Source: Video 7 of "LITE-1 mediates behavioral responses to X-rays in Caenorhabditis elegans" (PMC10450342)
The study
The authors expose freely moving adult C. elegans to X-rays, film their behaviour, and test what part LITE-1, a worm UV-photoreceptor protein, plays in any response. They use wild type worms, photoreceptor mutants, and a transgenic strain.

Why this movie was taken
It shows one crawling adult hermaphrodite of the transgenic strain pmyo-3::lite-1, which expresses LITE-1 in muscle cells, before, during and after focused X-ray stimulation at 1 Gy/s. The worm is on an agar plate with a bacterial (OP50) lawn, in a single view lit from below by a white LED; no fluorescence is described for this imaging. The X-ray spot is about 0.85 mm wide and the worm is placed at its centre. The methods for these trials give about 10 s of baseline, then a 15 s pulse; the stage may be moved to position the worm. The first and last frames show no clock, scale bar or beam marker, so the exact pulse timing in the file is unsure.

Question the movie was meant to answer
Does the worm's movement, posture or other visible behaviour change with X-ray exposure, and if so how and when?

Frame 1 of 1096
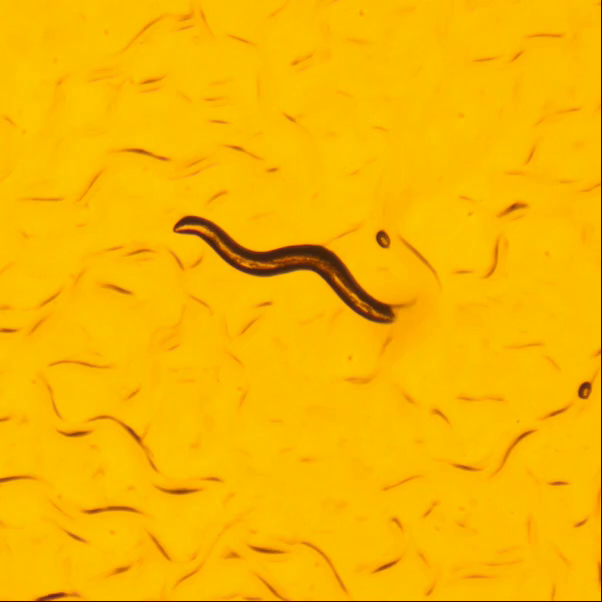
The worm is in a crawling posture and shows no sign of paralysis or whole-body contraction: its body holds smooth, alternating dorsal and ventral bends. A single frame cannot show whether it is moving or in which direction, and I would not assign head and tail yet.

Normally, 95 body wall muscle cells in four lengthwise strips produce these bends. Cholinergic motor neurons excite muscle on one side while GABAergic neurons relax the opposite side, and the pressurised body and elastic cuticle turn this alternation into a travelling wave. The *myo-3* promoter places LITE-1 in these muscles and also in the vulval and uterine muscles that lay eggs. In earlier work, UV or blue light on worms with muscle LITE-1 caused contraction and paralysis, so the protein can excite muscle directly, bypassing the nervous system.

The experiment asks whether X-rays can do the same. If so, dorsal and ventral muscle should contract together, probably stopping the wave and shortening the body, and the egg-laying muscles might expel eggs. Two oval objects, probably eggs, already lie on the lawn, one near the worm, so any later count must start from these. This is presumably the baseline before the pulse.

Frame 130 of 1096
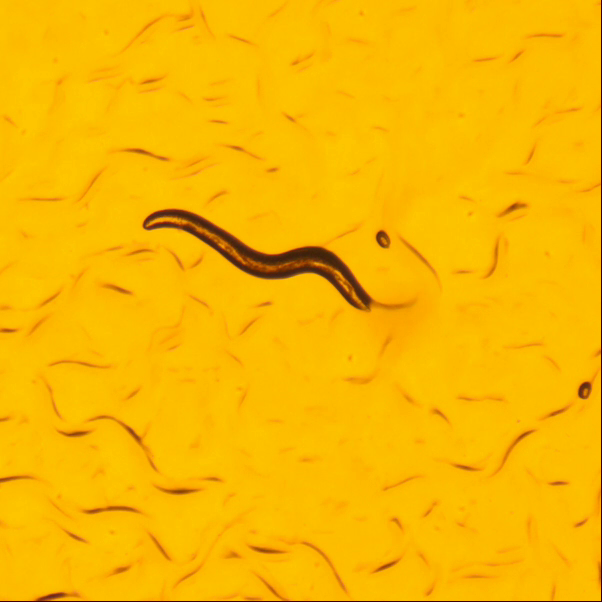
The worm is crawling forward slowly and in bursts, with its nervous system still controlling the muscles. The end away from the nearby egg is probably the head: it leads, and it swings to one side, then back to the other, while the midbody barely changes shape. Head and neck muscles are driven by their own motor neurons (such as SMD and RMD), so the head can probe while the trunk is nearly still.

At first only the head moves. The whole body then slides forward, slows again, and ends up about a tenth of a body length ahead, with the trailing end drawing a longer groove in the lawn. The trunk follows its own path, as expected for a bending wave pushing against the surface. Such stop-and-go movement is common in worms dwelling on food.

The body shows no clear shortening, the bends persist, and both presumed eggs remain with none added. I see no sign of muscle LITE-1 activation; this is probably still baseline.

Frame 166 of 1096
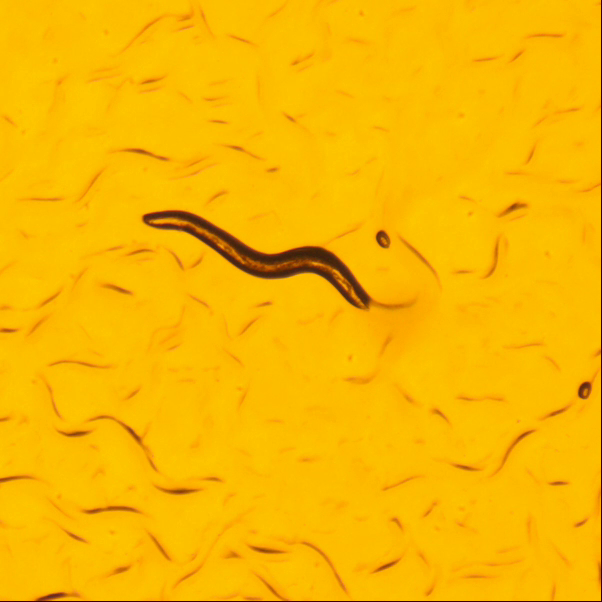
The worm has paused, and only its head is still searching. The head first curls slightly further to one side, then unbends until it is nearly straight, while the trunk keeps its bends and the tail hardly shifts. Head and neck muscle on the inside of the curve is probably relaxing as the opposite side takes up tension. That requires the two sides to be driven separately, so the head motor circuit is still in control. The trunk can hold its shape with little movement because no new bend is travelling back along it; friction with the lawn and the stiffness of the pressurised body probably help.

This pause resembles the earlier one, so by itself it is no evidence of an X-ray effect. Strong muscle LITE-1 activation should shorten the body and stiffen the head along with the trunk, since *myo-3* is also active in head body wall muscle. Neither is seen, and no egg has been added.

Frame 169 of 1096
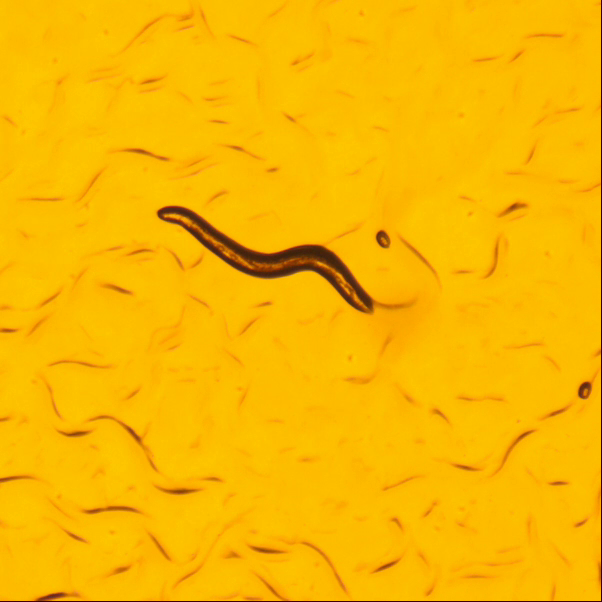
The worm breaks its pause with an abrupt backward jerk. After one nearly unchanged frame, the head pulls back by about a twentieth of a body length in a single frame step, then barely moves. The tail backs along its groove by less than half as much, while the midbody bends stay in place, so the body has slid a little along its own curve and also seems slightly shorter, by a few percent.

Unequal movement of the two ends fits brief contraction of dorsal and ventral muscle together, strongest in the front half. This is the first sign of what muscle LITE-1 activation could produce, and it weakens my view that this is all baseline. A spontaneous reversal, driven by AVA command interneurons and A-type motor neurons, remains possible, but it should send a bending wave from tail to head, and none is visible yet. Sustained shortening would favour direct muscle activation. No egg has been added.

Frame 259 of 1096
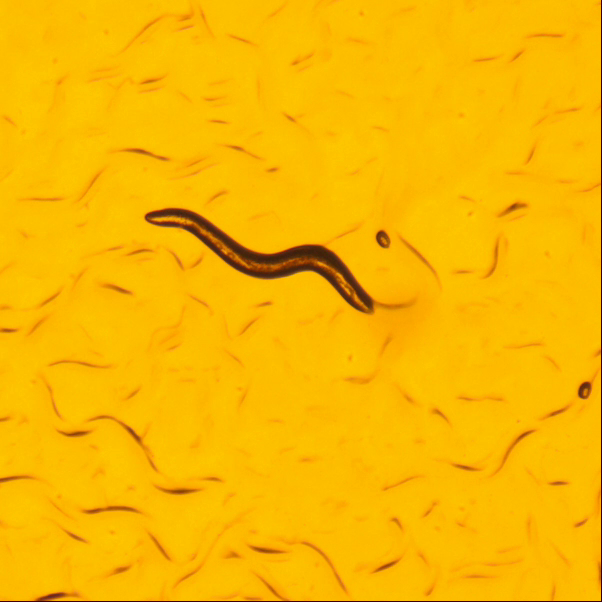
The worm has recovered from the jerk and returned to its earlier state, with the trunk parked and the head searching. The head reaches forward again by about a twentieth of a body length while the tail tip and midbody bends stay in place, so the front of the body lengthens back out instead of the whole animal crawling. Most of this recovery comes early. The head then curls toward one side and straightens twice, so its muscles are still relaxing and contracting in alternation, probably under the head motor circuit.

This weakens the idea I raised at the jerk: lasting LITE-1 drive in muscle should hold the body short and stiffen the head. No tail-to-head wave followed either, so the jerk was not a full reversal; a brief, spontaneous head withdrawal now seems likelier, though a weak, transient muscle response remains possible. With no new egg and no whole-body contraction, I see no sustained X-ray effect yet.

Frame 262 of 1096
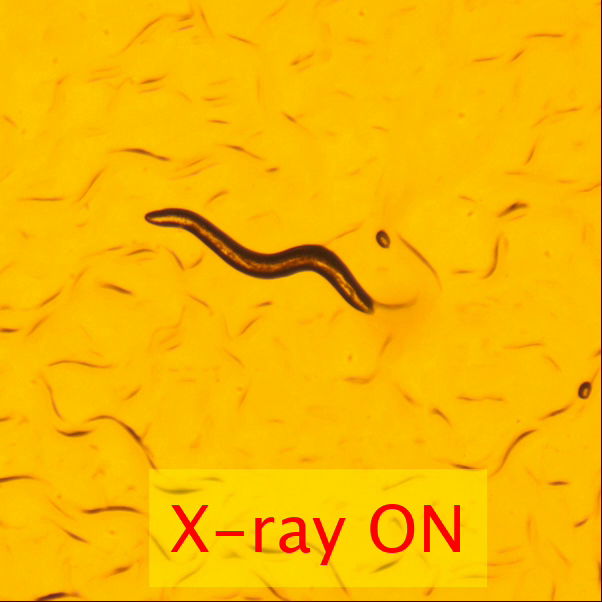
The X-ray pulse has just begun, and the worm has not yet responded: head, trunk bends, body length and tail tip are unchanged in the few frames since "X-ray ON" appeared, and no egg has been added. The label places all the earlier behaviour in baseline, so the backward jerk was spontaneous and I withdraw the idea that it could be a weak LITE-1 muscle response.

The lack of immediate change is not evidence against an effect. If the baseline was about 10 s, these frames cover only about a tenth of a second and roughly 0.1 Gy. LITE-1 would have to be activated, either by the X-rays or by reactive oxygen species they create in water, and then depolarise muscle enough to admit calcium and build tension. That chain probably takes longer than this. The worm enters the pulse with its trunk parked, so continued stillness would tell us little; shortening, a stiffened head or egg release would be informative.

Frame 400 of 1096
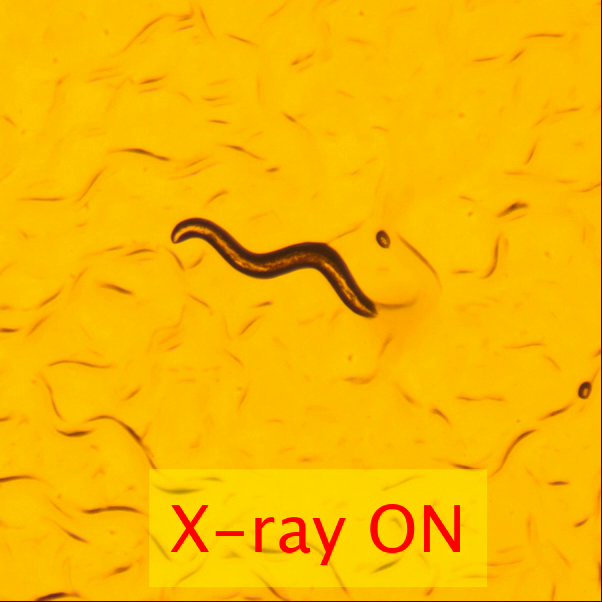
About three seconds into the pulse, the worm backs up, and over the next two seconds it begins to shorten, but it is not paralysed. For the first half of this interval it stays parked. Then the whole body slides backward along its own bends: the head retracts by about a tenth of a body length and the tail backs along its groove by about half as much, with only about 2% shortening. The head swings straight toward one side and then curls sharply to the other. In the last second the tail slides forward again almost to where it was, but the head does not regain its reach, so the body ends about 7% shorter than at pulse onset.

The opposite head bends show that muscle on each side can still relax while the other contracts, so LITE-1 is not forcing all the muscle to contract together. The backward slide itself could be a brief reversal driven by AVA and A-type motor neurons, like the smaller jerk in baseline. The shortening that follows is harder to explain that way, because it grows as the tail moves forward again. Partial co-contraction of dorsal and ventral muscle fits it, and the delay would allow a slow X-ray response. No new egg is visible; lasting shortening would strengthen the case for muscle.

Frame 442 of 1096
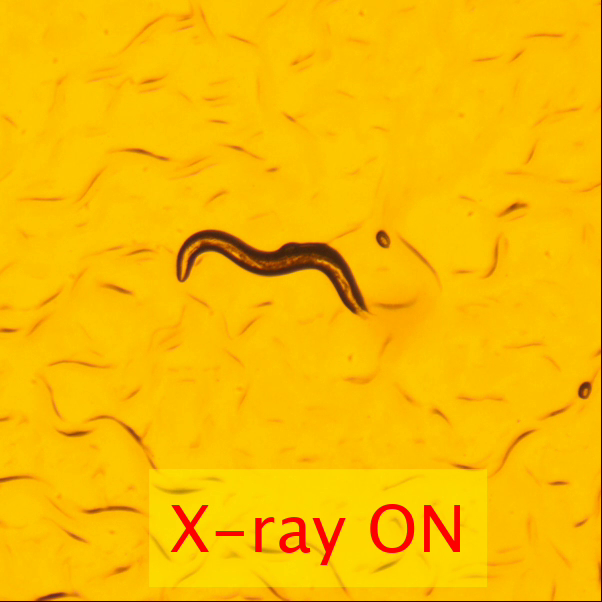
About six seconds into the pulse, the worm appears to push out an egg. An egg-sized, rounded bulge appears abruptly at midbody, near where the vulva should be, and persists against the body. It is probably a newly laid egg, though a protruding vulva remains possible. This side would then be ventral, making the deepening head curl dorsal.

Normally, HSN neurons drive vulval muscles to open the vulva while uterine muscles help push the egg. Here, *myo-3* places LITE-1 in these muscles, so X-rays could excite them directly. The body was already shortening before the bulge appeared and is now about 8% shorter than before the pulse, so body wall muscle co-contraction may have raised internal pressure and helped expel the egg. The tail also draws forward and the bends shift back along the body, so the worm is creeping forward as well.

The timing and combination strengthen the case for muscle activation, and in other work worms with muscle LITE-1 also shortened and ejected eggs within ten seconds of a chemical that activates it (PMC13419714). One egg could still be spontaneous. The head still curls smoothly, so any such activation is incomplete; further eggs or lasting shortening would be stronger evidence.

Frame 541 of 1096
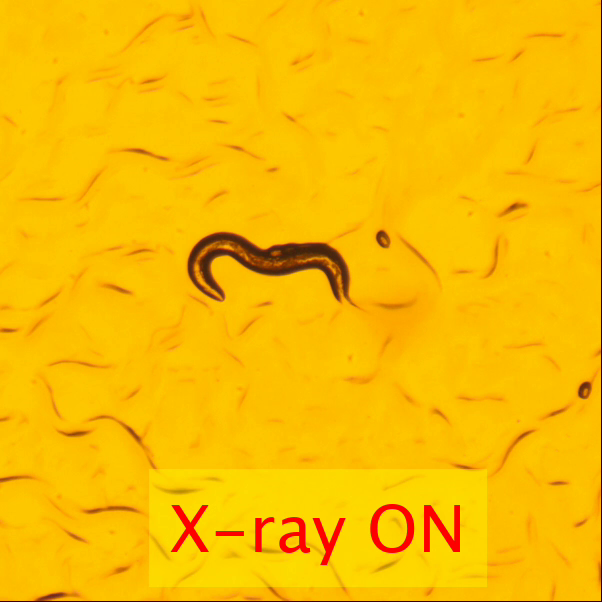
By about eleven seconds into the pulse, the worm has probably laid at least a second egg, and its body has shortened further. The midbody bulge lengthens toward the head at about eight to nine seconds, and by the end an oval with a pale centre lies beside the earlier lump. This favours eggs pressed against the body over a protruding vulva, though I cannot count them exactly. Eggs expelled in quick succession suit lasting excitation of vulval and uterine muscle through *myo-3*-driven LITE-1, but a spontaneous HSN-driven bout can also release several.

The body loses about another 5%, so it is now about 13% shorter than before the pulse. Dorsal and ventral muscle are therefore probably contracting together along much of the trunk. The head curls further dorsally and only begins to open at the end. The rear bends more sharply the same way while the tail tip draws forward by about a tenth of a body length. Part of this is slow forward creeping, because the trunk slides along its own bends, and part is the shortening itself. The worm therefore still makes a sluggish forward movement, and with the head's smooth curl this rules out complete paralysis.

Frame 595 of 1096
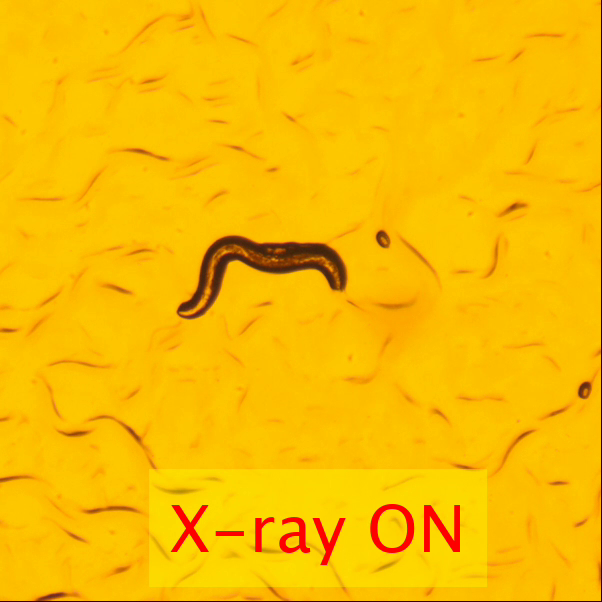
About thirteen seconds into the pulse, the worm reverses its head curl and then abruptly pulls in its rear. The head first unbends slowly to nearly straight, then bends ventrally in the last fraction of a second. Its two sides are still driven separately, so lasting dorsal dominance, as I suggested earlier, now looks unlikely there.

At the same moment the fine tail tip leaves its groove and the posterior dorsal bend starts to open. The body shortens by about another 4%, to about 16% below its length before the pulse, which suggests that dorsal and ventral posterior muscle are contracting together. The rear end looks blunt again, but it also looked blunt during baseline crawling, so its shape alone says little. LITE-1 in body wall muscle could cause the shortening, and the posterior contraction of the normal defecation cycle could add to this last step; persistence would favour LITE-1.

Just before this, at about twelve seconds, a second pale oval appears on the head side of the first. It could be another egg, or an earlier egg shifting into view. Any direct muscle excitation is still partial, leaving the head mobile.

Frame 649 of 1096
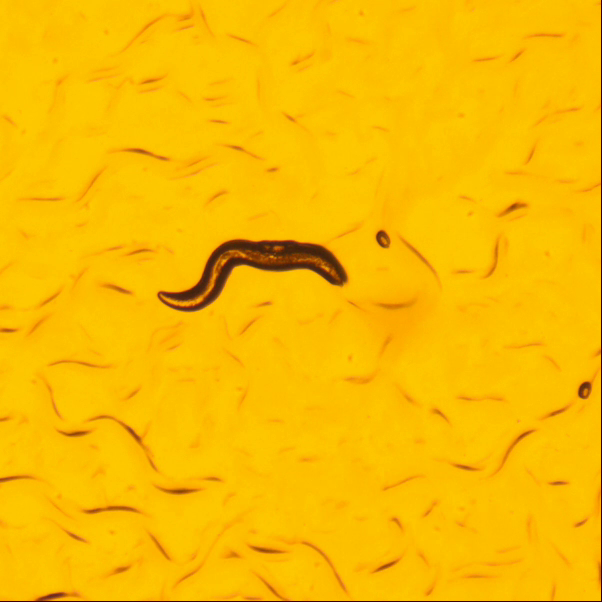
The X-ray pulse has just ended, and the worm leaves it with its head mobile and its body still contracted. The head bends further ventrally and reaches forward early in this interval, then largely holds that curl. Ventral head muscle is therefore probably shortening while dorsal muscle yields, still under neural control. The posterior dorsal bend also opens, but the fine tail tip does not reappear and the body does not lengthen.

The body remains about 17% shorter than before the pulse, and the trunk ahead of the eggs is about a tenth thicker, as expected if muscle squeezes a body of nearly constant volume. A shortening this large, built up over about ten seconds, makes sustained muscle drive through LITE-1 more plausible than a defecation contraction alone. Tail tucking could exaggerate it slightly. The eggs remain against the midbody, with no clear addition.

"X-ray ON" disappears only at the very end, so this cannot yet show recovery; calcium and tension could outlast the beam. Re-extension of the body and renewed travelling waves would now be the informative signs.

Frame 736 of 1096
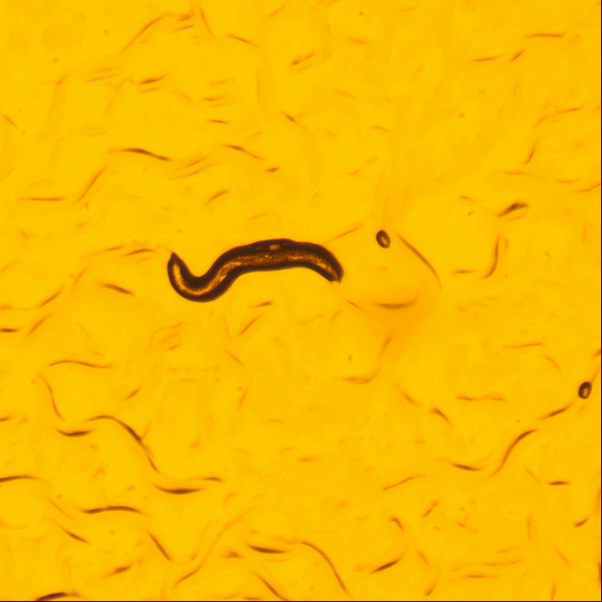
A few seconds after the pulse, the worm has not yet resumed crawling. Its head muscles drive a smooth, deepening ventral curl, while the trunk stays contracted. The head first holds nearly the same shape, then swings from pointing forward to nearly a right angle, so ventral head muscle keeps shortening as dorsal muscle yields. The bend behind the head shifts slightly rearward and the front of the trunk draws back, but no wave travels on through the egg-bearing midbody.

The body measures about 5% shorter than at pulse end, though the tight curl makes length hard to judge, and the trunk is still thicker than before the pulse. The tail creeps slightly forward. Muscle excitation, probably through LITE-1, therefore seems to outlast the beam, perhaps because calcium is cleared slowly. Lingering peroxide is a less obvious cause, since in other work hydrogen peroxide inhibited LITE-1 (PMC7755287). A tucked tail could add to the apparent shortening.

The presumed eggs remain against the body with no clear addition, so laying has probably paused. Recovery of muscle length and travelling waves is not yet visible.

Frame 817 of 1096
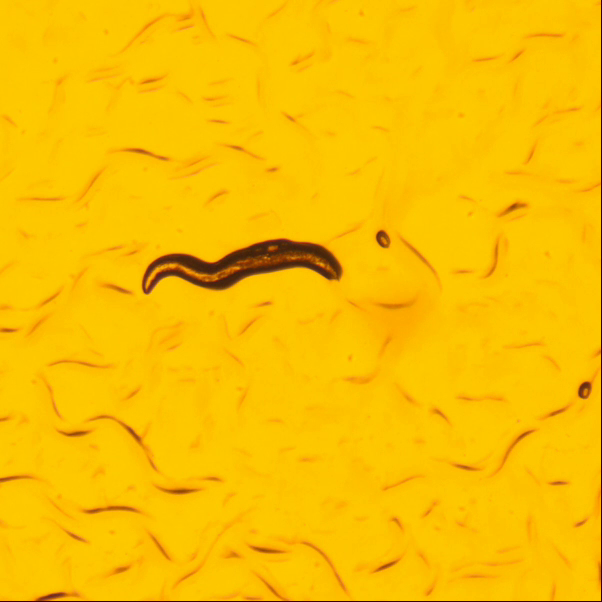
About six and a half seconds after the pulse, the worm's front half is regaining alternating bends while its trunk remains contracted. The head opens its ventral curl, quickly at first, extends forward, and bends dorsally. It then nearly holds before curling further. Ventral head muscle must be relaxing as dorsal muscle shortens, so head motor neurons can still switch sides despite any lingering muscle excitation.

The ventral bend behind the head flattens and shifts slightly rearward, perhaps the start of a travelling wave. It does not pass through the egg-bearing midbody, so the worm is not yet crawling. The body measures about 7% longer than at the tightest curl, mostly in front, and much of this is probably simple uncurling.

The body is still about 16% shorter than before the pulse, making a brief defecation contraction an unlikely explanation. Slowly decaying LITE-1 excitation fits, though a tucked tail could exaggerate the shortening. The presumed eggs stay in place with no clear addition.

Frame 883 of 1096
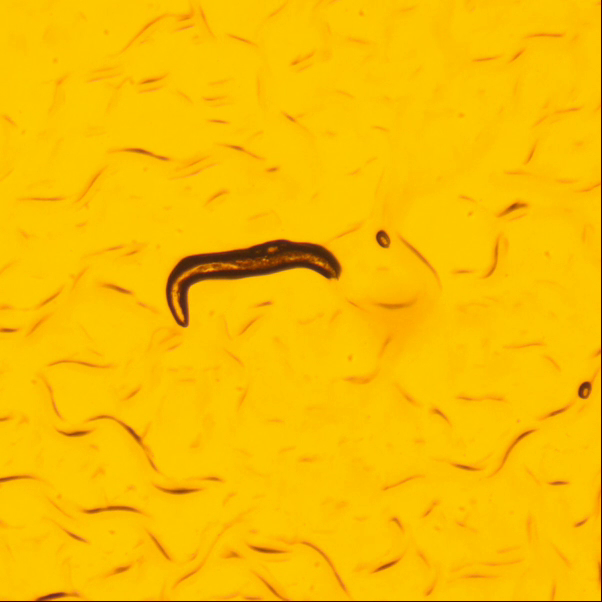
About nine seconds after the pulse, the worm's front half is still bending freely, but the movement dies out before the midbody. The head deepens its dorsal curl to roughly a right angle and the bend spreads back into the neck, so dorsal muscle there shortens as ventral muscle yields. The tip hooks inward midway, then re-extends, a small searching movement that shows the head motor circuit in fine control.

The ventral bend behind the head flattens almost completely, without emerging farther back. This weakens my suggestion that it was the start of a travelling wave. Proprioceptive coupling normally lets each bend drive the next through the B-type motor neurons. Here the stiff or still-excited trunk may not follow, though a simple pause is possible.

The body stays about 17% shorter than before the pulse, with no clear recovery. Slowly decaying LITE-1 excitation remains plausible, and a tucked tail could account for only part of the loss. The presumed eggs stay against the midbody with no clear addition.

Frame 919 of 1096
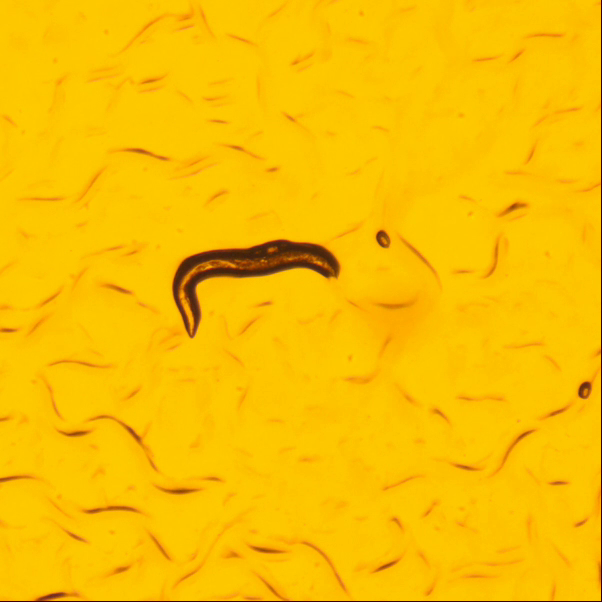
About ten and a half seconds after the pulse, the worm is still probing with its head, and the dorsal neck bend has started to move back toward the trunk. The head holds still at first, then reaches forward, swings further dorsally, and straightens again as it extends. Dorsal and ventral head muscles are therefore still alternating on a sub-second scale, probably under their own motor neurons.

The neck bend shifts rearward by a few percent of body length while the egg-bearing midbody and rear stay almost fixed. More posterior neck muscle is probably being recruited, perhaps through proprioceptive coupling of B-type motor neurons. This resembles the start of a forward wave, but the similar ventral bend earlier died out, so I would not call it recovery until it passes the midbody.

The body is still about 16% shorter than before the pulse, and any lengthening is slight and confined to the front. Lingering LITE-1 excitation remains the likelier cause, with a tucked tail perhaps adding to it. The presumed eggs stay in place, with no clear addition.

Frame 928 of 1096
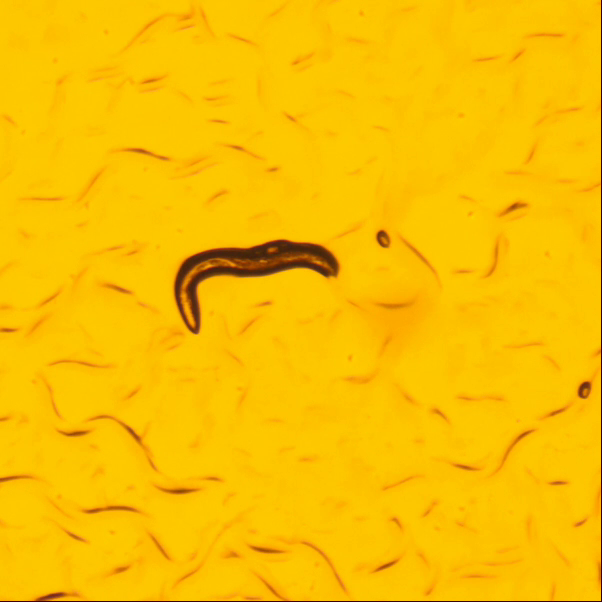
The worm stays parked and its head pulls back very slightly, by about 2% of body length, while the neck bend, egg-bearing midbody and blunt rear hold their places. The head tip also changes from pointed to rounded. Small contractions of head and neck muscle, or a slight roll or lift of the nose, could do this in roughly a third of a second. The whole field blurs and shifts during the interval, so I trust only the sharp start and end.

If that disturbance was a jolt to the plate, touch receptor neurons may have sensed it; in other work, a plate tap often makes worms reverse. Here the tail does not back up and no wave starts. That could mean the trunk is still unresponsive, but the jolt's strength is unknown, and it could simply be a focus change.

The neck bend has not advanced, so there is still no evidence of renewed crawling. No egg is clearly added.

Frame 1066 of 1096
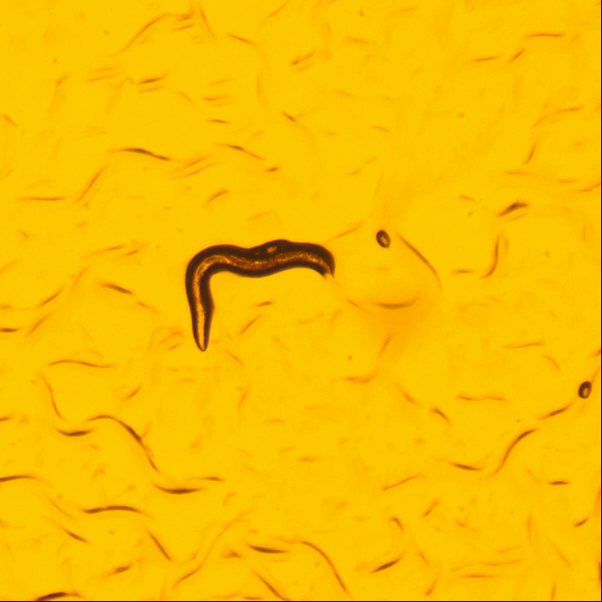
About sixteen seconds after the pulse, the worm is bending its neck further back and has regained a little length in front, but it is still not crawling. The head first extends, then curls sharply dorsally. It unbends more slowly over the next seconds, its tip even swinging ventrally for a moment, and ends nearly straight, reaching about 7–8% of a body length beyond its start. Its dorsal and ventral muscles thus still alternate under neural control, stronger evidence than before that the head is not held contracted.

The dorsal neck bend shifts toward the trunk, and a ventral bend deepens just ahead of the eggs. This supports posterior recruitment, perhaps through proprioceptive coupling. Yet the egg-bearing midbody hardly moves, and the rear creeps forward only about 2%, so no complete wave has passed.

The body ends about 15% shorter than before the pulse, only 2–3% longer than at the start of this interval. A short, pale point, probably the translucent tail tip, shows at the rear, so the whole tail is not tucked out of sight. Lingering LITE-1 contraction therefore remains plausible but unproven. No additional egg is clear.

